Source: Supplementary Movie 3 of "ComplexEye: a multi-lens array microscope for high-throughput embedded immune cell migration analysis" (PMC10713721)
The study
The authors build a microscope with 16 small glass lenses, each with its own image sensor and illumination, spaced to fit under the wells of a 96-well plate. The optics move while the plate stays still, and the system sits in a temperature-controlled incubator cabinet. It is built to film many wells of living cells at once, mainly human neutrophils.

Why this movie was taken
It is a long test recording on a cell type other than neutrophils. CT26 cells, a mouse (BALB/c) colorectal carcinoma line, were incubated on a 96-well flat-bottom plate; no drug or stimulus is mentioned. Imaging is bright-field, in greyscale, with no fluorescent marker, so grey levels do not report any molecule. There is a single panel. One frame was taken per minute for 11 hours; the printed clock runs from 00:00 to 11:00, read here as hours and minutes. Scale bar 50 µm.

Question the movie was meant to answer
What do the cells do over many hours in this microscope, and how do focus and field of view behave over that time?

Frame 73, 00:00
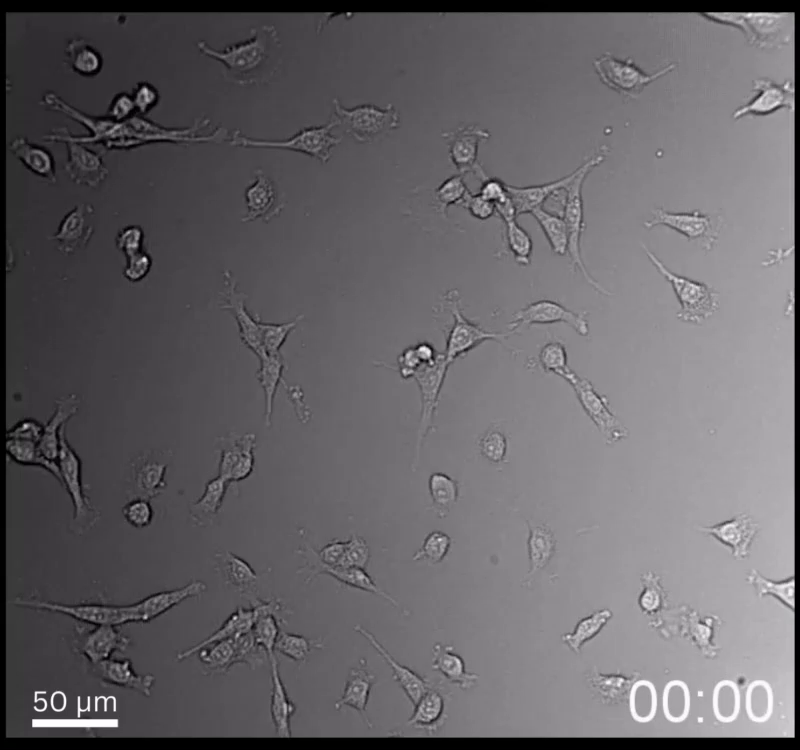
CT26 cells are mouse colorectal carcinoma cells that grow attached to plastic, and although they derive from an epithelial tumour, they commonly look and crawl like fibroblasts. In cells of this kind, actin polymerisation pushes out a thin lamella, adhesions to the substrate give it grip, and myosin contraction pulls the body and tail along. To divide, such cells usually round up, split and respread. With no stimulus mentioned, the recording should probe their baseline migration, contacts and proliferation, and whether they stay healthy and in focus for 11 hours.

At the start the culture is sparse, attached and well spread, with much free substrate. Many cells are already polarised: the two isolated cells at the right of the close-up each have a broad, ragged margin opposite a narrow tail, suggesting a front and a rear, though only later frames can show movement. Others are spindle-shaped or touch neighbours in small, loose groups rather than a tight epithelial sheet. Nuclei and granular cytoplasm are visible in the flat cells. A few compact, refractile cells sit alone or on clusters, and one rounded pair at the left could be finishing division; loosely attached or dying cells would look similar. Contrast here reflects thickness and refractive index only.

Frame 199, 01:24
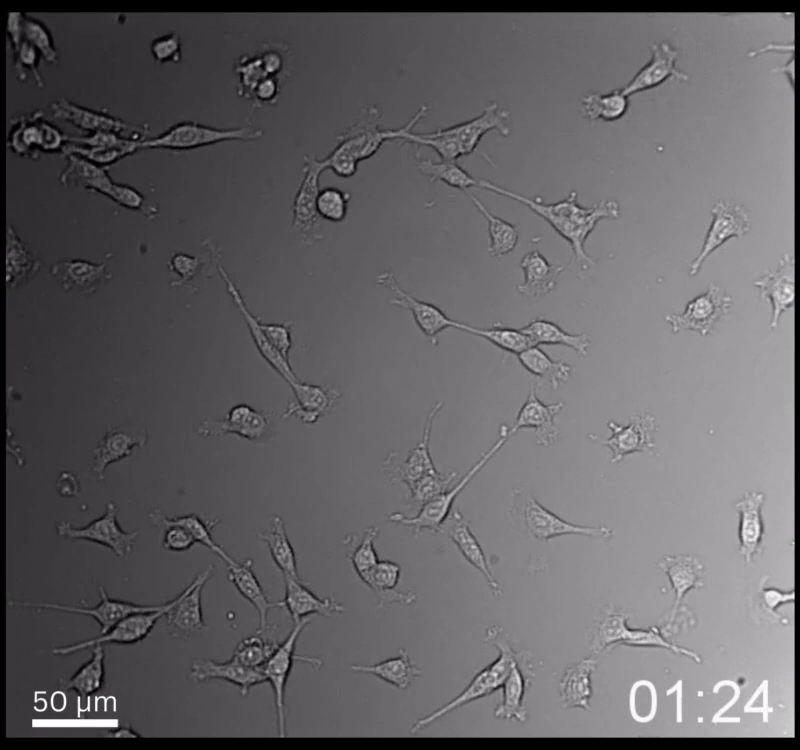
The CT26 cells are healthy, highly motile and already dividing, repeatedly making and breaking contacts instead of building a sheet. A cell at the top edge is round by about 00:44, lengthens, becomes two lobes by 01:04 and then blebs; one at the left edge, round by 00:24, is lobed by 00:33 and then two bodies. Both sequences fit mitosis. The rounded pair at the left flattens and spreads by about 00:28, favouring two daughters finishing division over dying cells. The cells there then join by thin bridges into a star, which has come apart by 01:24, probably because contraction and outward crawling overcome weak adhesions.

In the three-cell group below them, the lowest cell advances away from its partners while a thin process at the group's opposite end stays anchored, so the group is drawn out. Polarity is labile. Of the two isolated cells at the right, one retracts its long tail between 00:42 and 00:56 and becomes multipolar, while the other compacts and repolarises in a new direction.

One cell in the upper centre rounds up between 01:09 and 01:24, a candidate for mitosis. Cell outlines stay sharp, so focus is holding.

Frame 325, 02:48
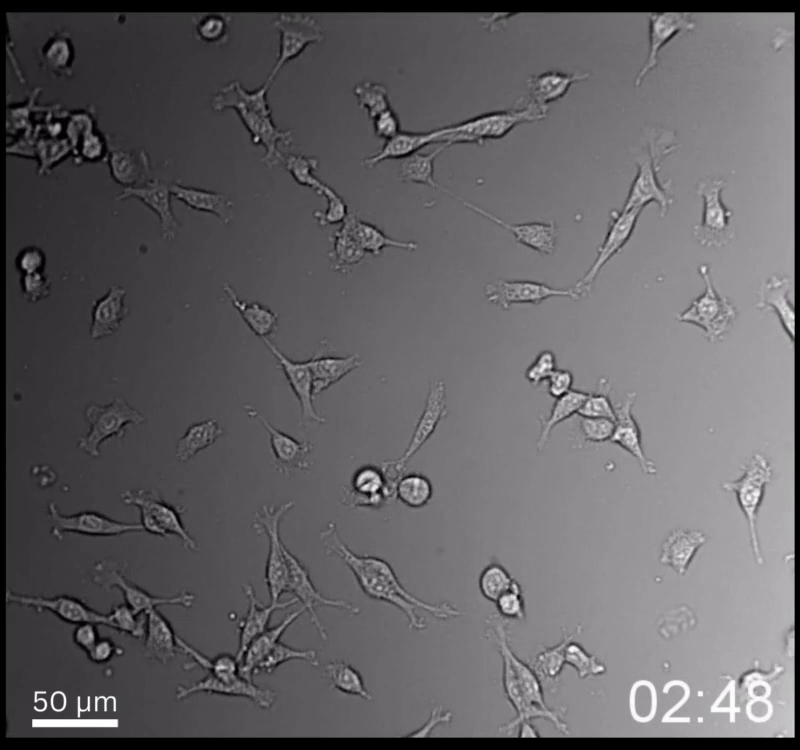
The CT26 population keeps proliferating while it migrates. The rounded upper-centre cell was indeed mitotic: it is bilobed by about 01:40, then separates into two daughters that have elongated by 02:48, still joined by a thin bridge. At least four other cells round up and split, including one at the left edge and two at the lower left. Each is round for roughly 15 to 40 minutes, then cleaves within a few minutes. Underneath, a stiff actomyosin cortex and weakened adhesions probably round the cell for spindle assembly before a contractile ring divides it. Rounding alone is not proof: one cell at the upper right rounds, then respreads as a single spindle.

Between divisions, crawling pulls contacts apart. The long process linking two cells at the lower left holds for over 40 minutes and is gone by 02:34; the upper cell compacts, then respreads. The compact cluster at the upper left includes at least one division: a cell with a line across it, probably a metaphase plate, at 01:29 to 01:41 becomes two bright bodies by 01:53. Its many other bright lobes could be dividing or dying cells.

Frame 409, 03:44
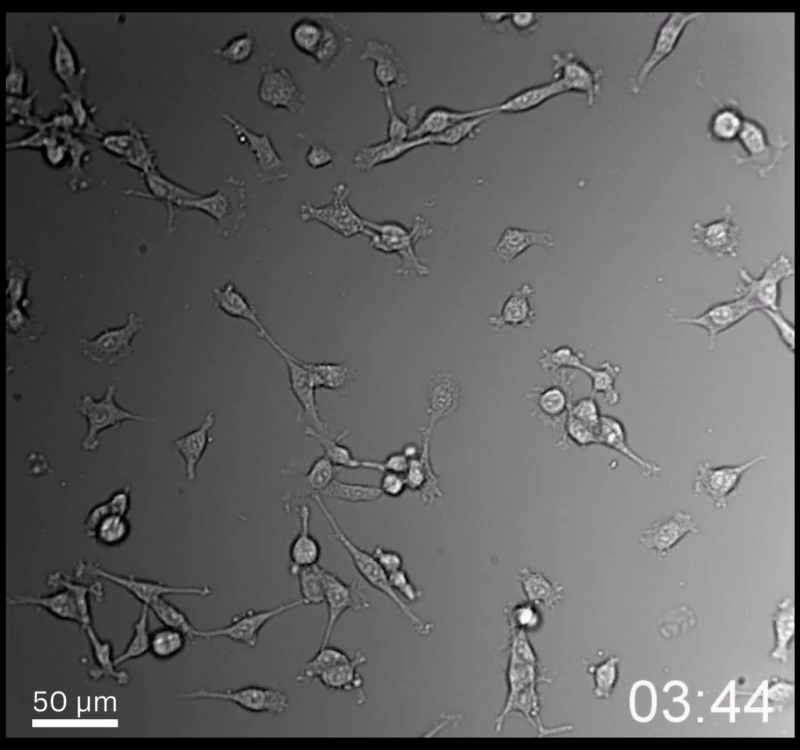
Proliferation continues, and the CT26 cells divide without leaving their neighbours. Beside the large spindle cell below centre, a partner that had probably been lying along it separates as a distinct body at 03:06, is round by 03:16, and has cleaved by 03:34. Its two lobed daughters then elongate against the spindle cell, which stays spread.

The two rounded central cells also divide soon after 02:48. A line across each was probably the metaphase plate. From 03:16 one cell there pulls away, drawing out a thin, straight bridge; if it is a daughter, its crawling is stretching the link before abscission, though a retraction fibre would look alike. New rounded cells appear, including at the left, lower left and upper right.

Migration stays abrupt. The long pair at the right pulls in its tail between 03:06 and 03:16, as expected when rear adhesions fail under myosin tension. Its former partner rounds twice, then respreads undivided. Immobile debris keeps its position, so the field is stable.

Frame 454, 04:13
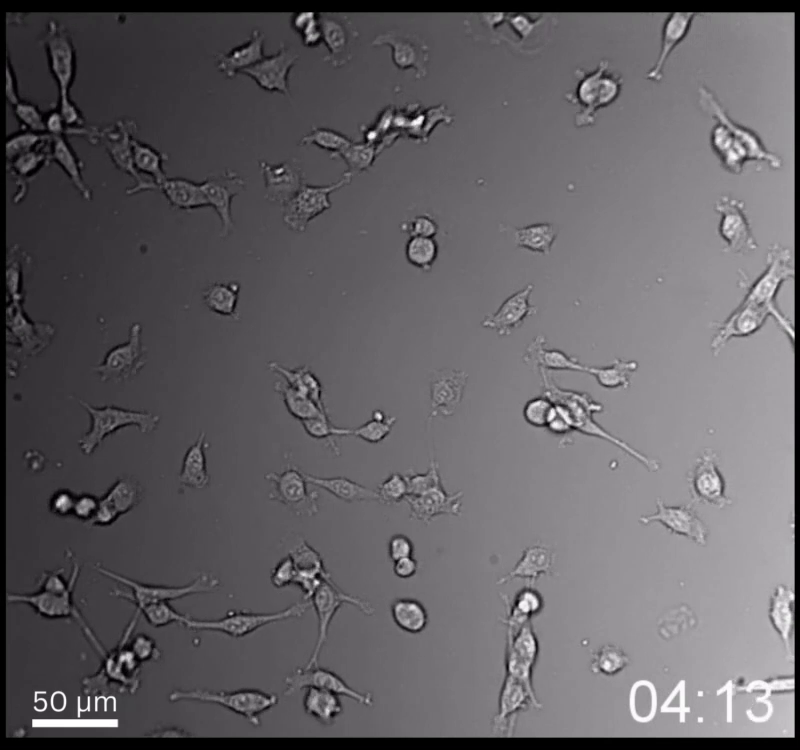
The CT26 cells keep dividing, and contact with a neighbour does not stop them entering or completing mitosis. At the left, a round cell with a line across it becomes two refractile bodies by 03:54, supporting the metaphase-plate reading. The rounded cells at the upper right and on the stalk below centre split by about 04:04. The lined cell in the right-hand group takes longer: it grows a process and becomes ragged by 03:58, then is round again by about 04:01 and still undivided at 04:13. A line alone is not proof, and a cell can loosen and re-form its round shape.

The large spindle cell below centre stays stretched until 04:04, then withdraws both long processes within five minutes and becomes an oval, leaving the paired daughters beside it free. This is probably adhesion release and cortical contraction at mitotic entry, but simple loss of grip would look alike until it cleaves.

Tension also breaks links: the upper chain loses its two end cells by 03:49, which recoil and then pile against each other, and the central pair parts by 04:04. Bright lumps left in the chain could be blebbing daughters or a dying cell.

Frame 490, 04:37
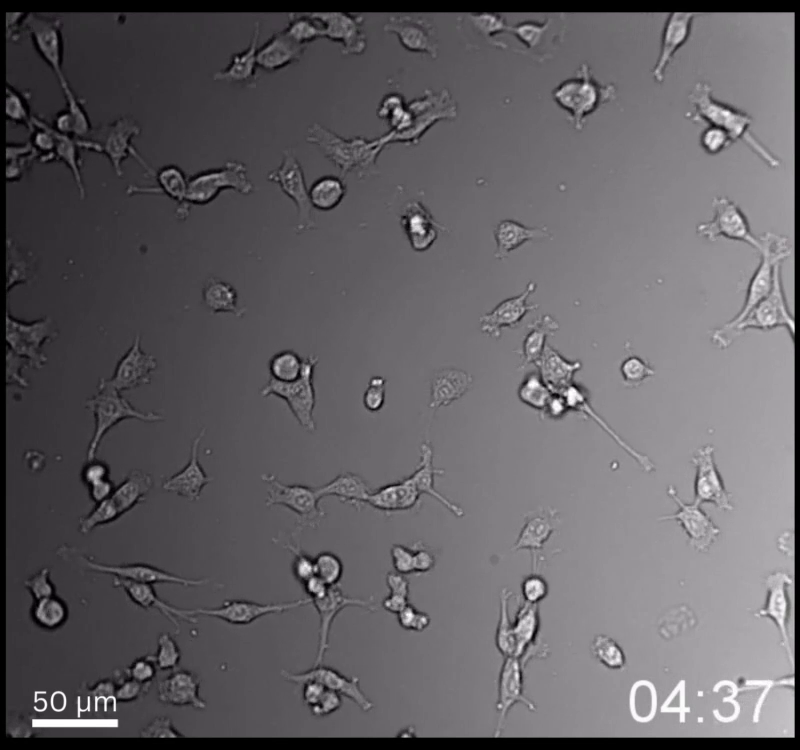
The large cell below centre was indeed entering mitosis when it dropped its processes, so the earlier alternative of lost grip can be set aside. The cell stays round to oval for about 20 minutes, stretches by 04:29, and has cleaved by 04:34. Its two daughters become lumpy by 04:37, probably blebbing as cortical tension relaxes and adhesions re-form. The older daughter pair above it draws together, overlaps, then opens out beside it by 04:34, so sisters can shift against each other before they grip the substrate.

The right-hand group divides too. Its re-rounded cell shows a line across it until about 04:32 and is cleaving at 04:37, supporting a metaphase plate, while a round neighbour has already become two bright bodies by 04:28. New candidates follow: one in the upper centre rounds up against a spread neighbour by 04:34, and another emerges round from the compacted group left of centre.

Contacts keep failing. The bridge in the right-hand group is gone by 04:18 and its outer cell recoils into a compact body. The long lower-left links also disappear as cells there contract, consistent with adhesion release under myosin tension. The sharp outlines show that focus is holding.

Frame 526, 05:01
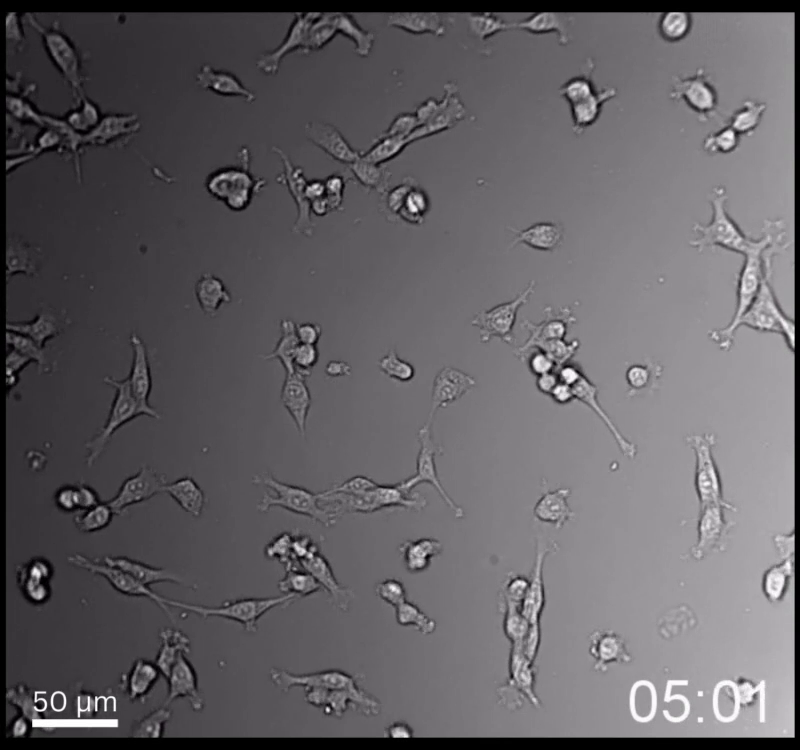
The earlier candidates prove to be dividing: CT26 cells complete mitosis beside spread neighbours and then bleb before settling. The round cell left of centre splits by about 04:42 and churns through several lobes until two round daughters settle against its neighbour by 05:01. A small body also separates there, perhaps a shed cytoplasmic fragment. The upper-centre cell stays round until about 04:50, then gives lobed daughters. Such blebbing probably reflects cortical tension outlasting cleavage. The cell in the right-hand cluster that was cleaving at 04:37 is two bodies by 04:40, so at least some of the bright, slow-spreading bodies there are newborn daughters rather than dying cells.

The spiky body at the upper right is clearly two-lobed by 04:58 while keeping a process. That is not evidence of division, because two cells piled together there when the upper chain recoiled, and their overlap gives the same outline.

Migration meanwhile resets polarity. The isolated cell to the right of centre widens its narrow process by 04:42 and moves its body into it, forming a thin tail at the opposite end by 04:58. It is a front–rear reversal, probably a shift in actin assembly and contraction.

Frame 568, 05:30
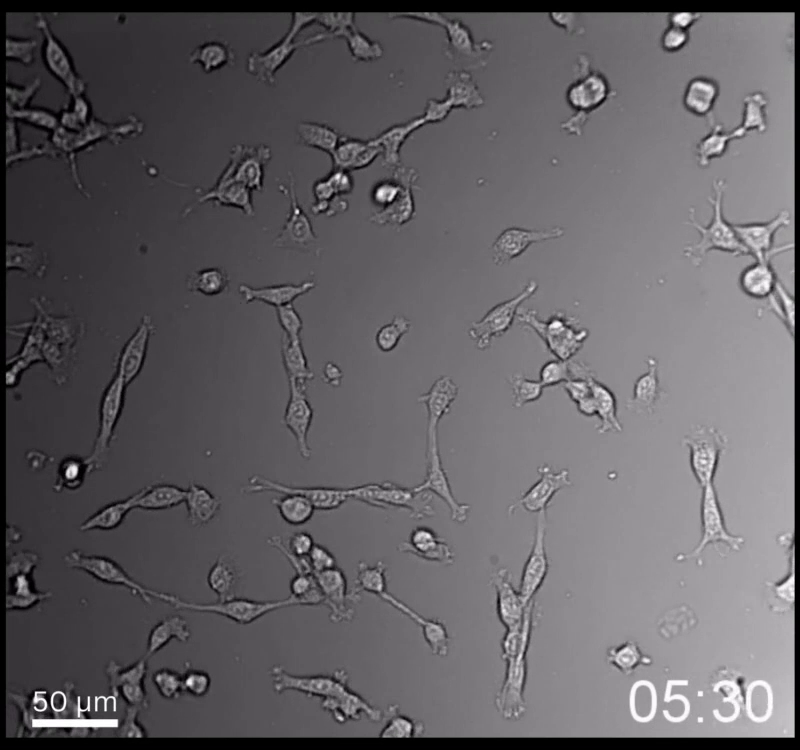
The CT26 cells are respreading after mitosis while others enter it. The bright bodies in the cluster right of centre flatten and extend processes by 05:30, favouring slow-spreading daughters over dying cells. The pair born left of centre also elongates into a chain with its neighbours, probably as cortical tension falls and adhesions re-form.

At the upper right, a ragged cell is round by 05:12, then shows a line across it, and turns box-shaped by 05:30, probably anaphase elongation. A lower-left cell, round by 05:12, has cleaved by 05:30. In the right-hand group, one cell withdraws its long process between 05:16 and 05:20 and rounds while still touching neighbours, a candidate for mitosis.

The isolated cell reverses again, its tail now on the opposite side by 05:16, so its polarity is short-lived. The piled-up pair at the upper right lies end to end until about 05:20, then shares one compact outline by 05:30 as one cell moves over the other.

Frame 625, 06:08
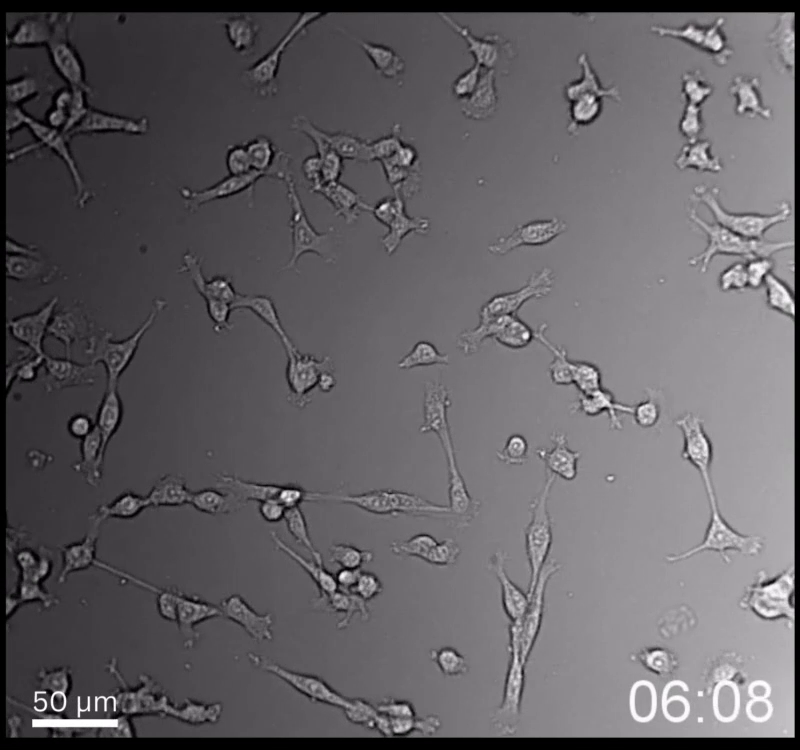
The CT26 cells finish several divisions, while tension snaps contacts within minutes. The box-shaped cell at the upper right has cleaved by 05:36, supporting the anaphase reading, and its daughters slowly draw out into a short chain. The round cell in the right-hand group splits by 05:49 and then becomes lobed, confirming that candidate as mitotic. Another, pressed against the long spindle cell left of centre, also cleaves between 05:42 and 05:49. The piled-up pair at the upper right resolves into a round body beside a spread one, as expected of two separate cells that overlapped.

The upper-centre chain stretches to the top group until 06:01, then parts by 06:08, and both sides draw in. A pair in the cluster right of centre separates similarly between 05:54 and 06:01: one cell retracts toward the cluster and the other is left small and round. Probably myosin tension exceeds weak adhesion. The isolated cell shortens its tail into a spindle, again losing a clear front.

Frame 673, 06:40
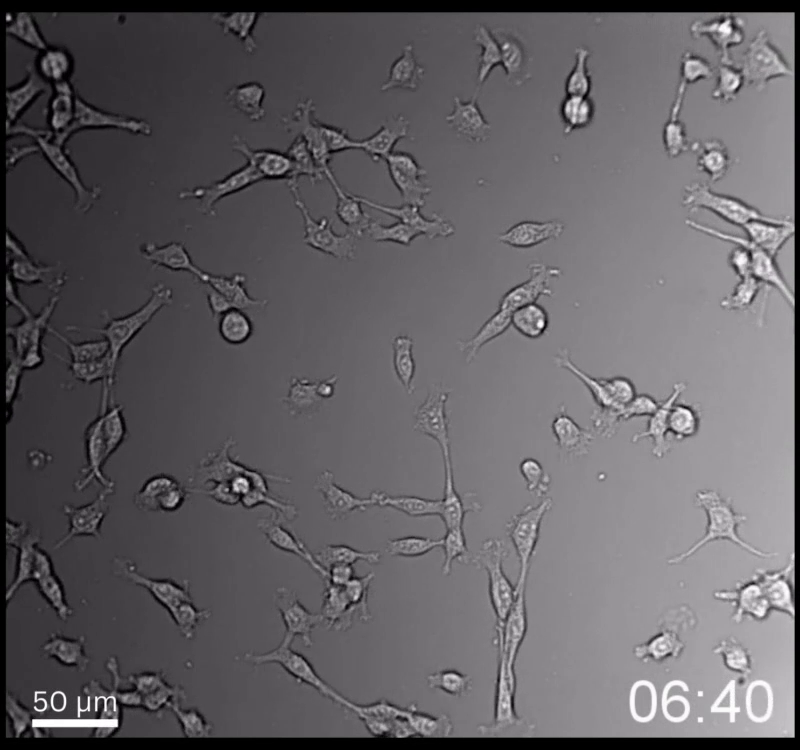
A new set of CT26 cells rounds up while earlier daughters respread, so proliferation continues without a visible slowdown. The round member of the upper-right pair tightens and carries a line across it from 06:13 to 06:40, a probable metaphase plate, while its partner keeps a long process. The two touching cells are therefore probably at different cell-cycle stages. Another cell rounds against the spread cell right of centre by 06:29, as does one inside the star at the upper left. None of these has visibly cleaved.

Left of centre, a tethered cell rounds by 06:29 and is drawn tens of micrometres toward its neighbours, leaving a flat cell behind. Probably its adhesions loosen while the contracting link pulls it in.

Tension also parts the long pair at the right, whose upper cell joins the nearby cluster, and the lower-left chain by about 06:34. Meanwhile the paired round cells in the upper centre flatten into the top group, rebuilding its contacts.

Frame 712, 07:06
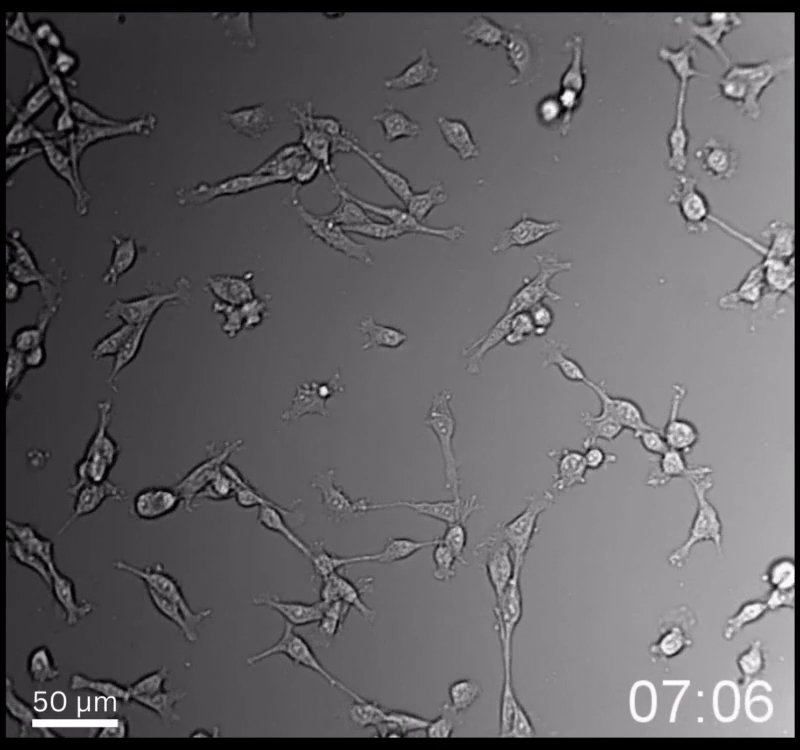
The CT26 cells complete the mitoses flagged earlier, and several contacts form or stretch. The lined cell at the upper right splits by 06:48, supporting the metaphase-plate reading, and its daughters swing out of line while still touching. The round cell against the spread cell right of centre becomes lopsided at 06:44 and cleaves by 06:48. The cell drawn toward its neighbours left of centre splits by 06:53, so its earlier loss of grip was mitotic rounding. Both pairs then bleb for over 10 minutes, probably under persistent cortical tension. The round cell in the star gives two bright bodies by about 07:01, probably daughters.

In the right-hand group, one cell compacts behind a ragged front while a thin tail lengthens back to its partners, which bunch up, so the link holds under tension. Contacts also re-form: the small cell stranded at 06:01 reaches a nearby cell by about 06:53 and moves around it, and the three-armed cell withdraws its lower processes and joins the cluster above by 07:06. A lower-right cell rounds by 06:53, a mitotic candidate.

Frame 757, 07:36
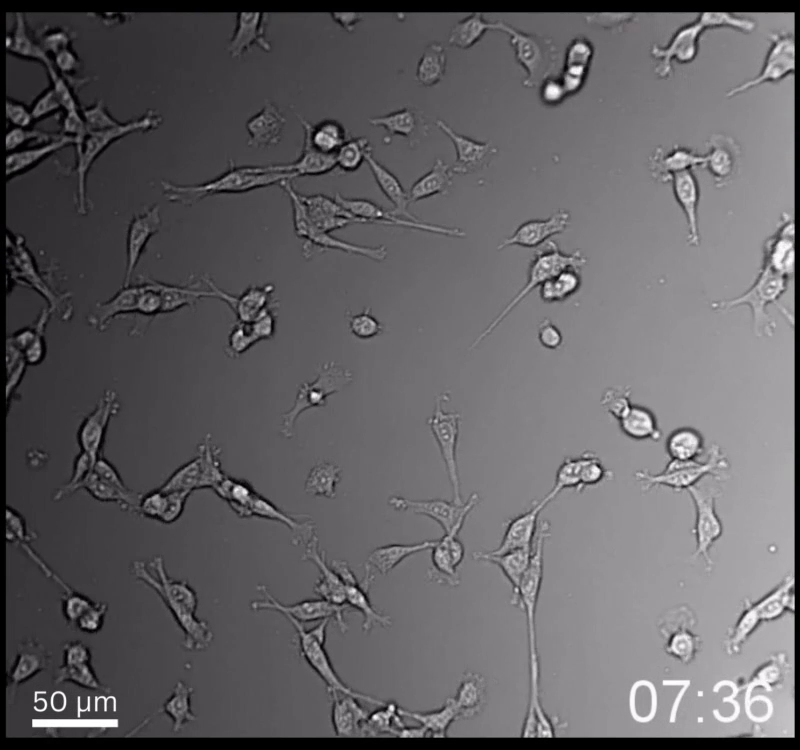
The CT26 cells keep rounding up and dividing, and tension breaks several long links within minutes. In the cluster right of centre, the outer cell compacts while a thin process holds it. Between 07:21 and 07:25 that link fails, leaving the outer cell small and round, while its partner retracts the stub and rounds into a compact body. The nearby chain, which reaches the tall group and touches this partner by 07:25, parts from it by 07:34, and the cell at its freed end draws in. At the upper right, a chain loses contacts at both ends by 07:25. Probably myosin contraction outruns weak adhesions, and mitotic rounding may add to the pull.

The lined cell at the lower right becomes two bodies by about 07:20, then spreads, supporting division. Another cell in the cluster withdraws its process and rounds, as does one in the upper-centre group; with the compact partner, these are mitotic candidates. The pair born by 06:48 against the spread cell is still compact, so respreading can take over 45 minutes. New contacts also form: left of centre, a spread cell extends a long process to the blebbing group by 07:21.

